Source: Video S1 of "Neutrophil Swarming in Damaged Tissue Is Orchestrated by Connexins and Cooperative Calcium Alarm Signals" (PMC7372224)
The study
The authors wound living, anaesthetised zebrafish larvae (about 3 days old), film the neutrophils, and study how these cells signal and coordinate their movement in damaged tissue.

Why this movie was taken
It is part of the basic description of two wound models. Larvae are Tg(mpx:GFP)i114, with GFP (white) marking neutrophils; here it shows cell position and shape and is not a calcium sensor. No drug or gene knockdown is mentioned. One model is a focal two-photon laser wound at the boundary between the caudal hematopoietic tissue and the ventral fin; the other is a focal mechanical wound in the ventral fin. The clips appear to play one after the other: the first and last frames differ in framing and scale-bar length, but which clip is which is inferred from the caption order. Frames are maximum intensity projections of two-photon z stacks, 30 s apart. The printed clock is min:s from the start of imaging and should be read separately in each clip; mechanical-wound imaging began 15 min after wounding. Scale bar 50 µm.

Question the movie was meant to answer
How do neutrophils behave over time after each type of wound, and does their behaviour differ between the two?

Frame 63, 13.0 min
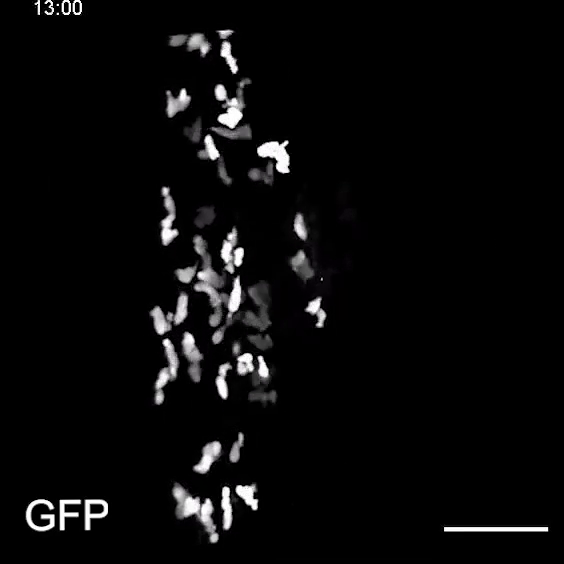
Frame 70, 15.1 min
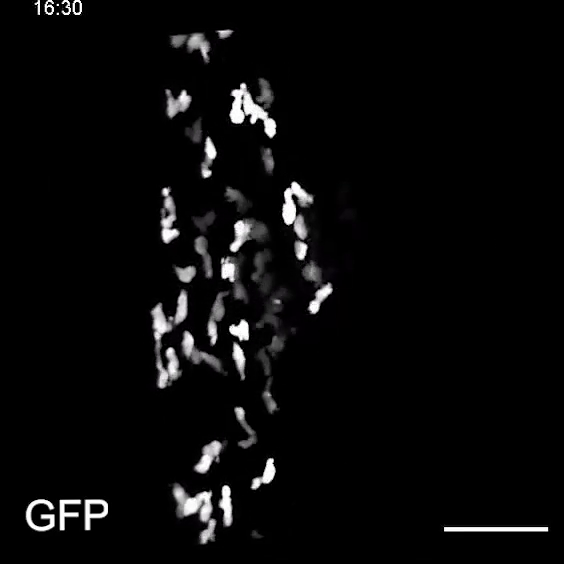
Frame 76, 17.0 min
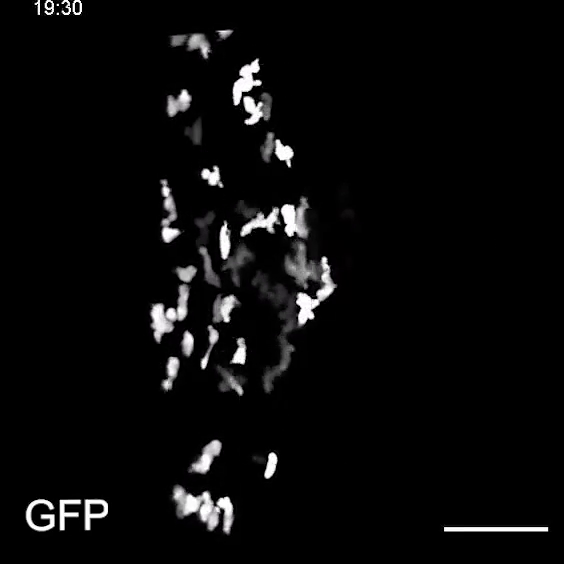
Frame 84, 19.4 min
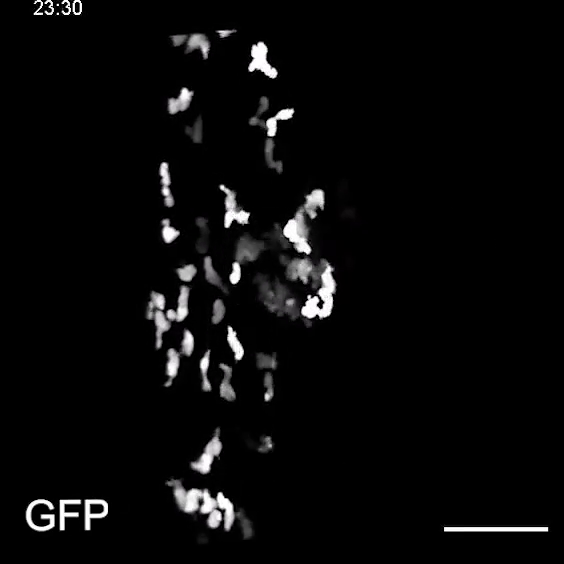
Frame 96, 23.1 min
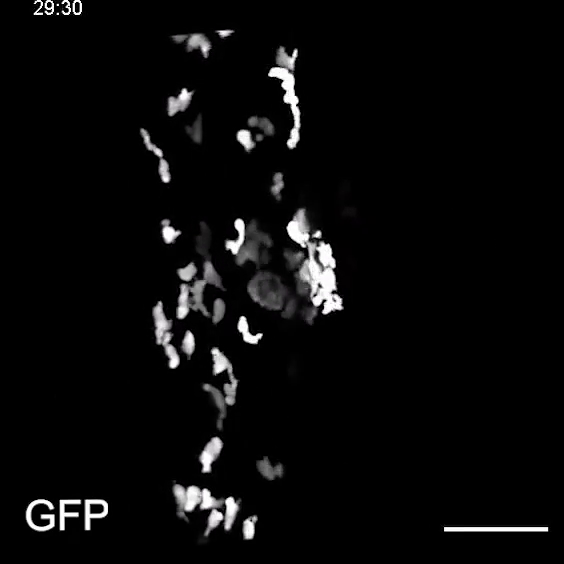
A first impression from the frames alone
The dim ring-like patch could be a swollen dying neutrophil that seeds a second focus. Seen: at 29:30 a dim round body about 17-20 µm across has a smooth rim and a mottled centre. It then becomes knobbly as dim cells join, and stays beside the main cluster to 59:30. The notes read it as several packed cells. A single expanded cell with diluted GFP is an alternative, since dying neutrophils swell into dim spheres in the companion laser-wound movie. Established: dying neutrophils can nucleate swarming. Inference: one swollen cell may have drawn in the neighbours that later hid it, near where bright cells lost signal at 00:30.

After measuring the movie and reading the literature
The glowing ring is probably huddled neutrophils
In the one laser-wound clip, a dim ring beside the main immune-cell cluster is most likely not one swollen dying cell: several cells seem to gather there first, and then one more crawls in and wraps around them, making a smooth rim for a few minutes.

The decisive tests, single z-planes with nuclei and a death dye, cannot be run: this clip is a projection of one green channel. Everything below rests on one ring in one larva.

The first reader saw a dim ring beside the bright cluster at 29:30 and asked whether one dying neutrophil had swollen and drawn in others. The ring is there: about 17.5 µm across, with a brighter rim and mottled centre. What preceded it points elsewhere.

From about 17:00 to 24:00 several dim, crawling bodies come together here, forming a lumpy patch by 23:30-27:30. So it is knobbly first and ring-like second. One elongated neutrophil, the only clean tracked arrival, then touches the patch at 26:30-27:00 and spreads along its left side; the smooth rim appears at 28:30-31:00. The bright arc slides from about 115 to 200 degrees by 33:00 while an interior spot stays still, although a static lobe takes over the automatic peak in some frames.

The newcomer carried 18-19 thousand intensity units before approach; the patch gained 17-22 thousand as it joined. Gains this large peak only twice in the record, at 22 and 27 min. Dilution by swelling predicts no such gain. Display scaling makes this supporting evidence only.

Two death spheres in one Video S3 clip are smooth and 11-13 µm across, lasting about 4 and 2 min; one is followed by a propidium iodide-positive nucleus. The ring is larger and rougher. Several results cut the other way. Before the newcomer, patch texture overlaps that of single dim neutrophils. The rim lasts only about 2.5 min, like a death sphere. Neutrophil death in the paper occurs around 20-60 min, which includes this time. Signal at the site to 59:30 does not show one lasting body, because other cells keep joining.

The patch lies just inside the wound ellipse, and Figure S1E, apparently the same larva, encloses it in the wound outline. Figure 3D shows another newcomer wrapping a cluster. Other laser-wound figures opened show no matching ring that I noticed.

The best reading, about 85%, is a small group of neutrophils with a late arrival draped around it; one dying cell is about 6%. Why the cells gathered is untested. A laser-killed cell at the core would fit the paper, but this movie cannot show it. A hidden living pioneer, as in PMC8298094, was not seen first but is not excluded. This looks like ordinary cluster growth, so interest is low.

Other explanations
1. One swollen dying neutrophil seeding the patch: about 6%. For: round outline at 29:30; rim life of about 2.5 min is like a death sphere's; pre-arrival texture is within or near the single-cell range; dim round bodies occur in Video S3. Against: gain, not dilution, of signal; moving rim; lumpy early form; no swelling of one body seen.
2. Rounded living pioneer hidden in the patch: about 5%. None seen before cells converge, but overlap could hide one.
3. Overlap of cells at different depths with no true group: about 4%. For: the patch is much dimmer than the bright cluster. Against: interior spots hold position for >10 min.
Add-on to the best explanation, not a competitor: the cells surround an unlabelled dead cell or debris, about 40%. For: the site is at the ablated edge, with a darker spot near (267,286) already present before B arrives. Against: that spot is 44-60 grey levels and may be a gap between cells.

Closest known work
PMC7372224 (source; opened in passages): nearest. Same wound; S1E includes the patch in the wound outline, and Figure 3D shows a newcomer wrapping a cluster. Differs: the ring itself is not discussed.
PMC8298094 (opened in passages): one rounded, non-motile pioneer becomes a swarm centre, excludes PI and is not apoptotic; balloon-like cytoplasm is released. Differs: no lone round pioneer is seen here first.
Lämmermann 2013: seen only as a reference, not opened.
Left as new: only the identification of this one ring as a newcomer's edge; no new biology.

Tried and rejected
Swelling or dilution of one cell: disfavoured, signal rises by about one tracked cell. Death sphere: disfavoured by size and by texture with the rim present, but not by texture before the rim, nor by timing. Separate focus outside the wound: rejected, patch is just inside the drawn ellipse and in S1E. Repeated frames: none in 84-118. Accounting for the earlier arriving cell: failed, it merges with neighbours. Rim tracking: partly confounded by a static lobe. Persistence as an argument: withdrawn, since other cells keep joining. Automatic measurement of the dim swollen body in the second mmc4 clip: failed, it merged with the cluster.

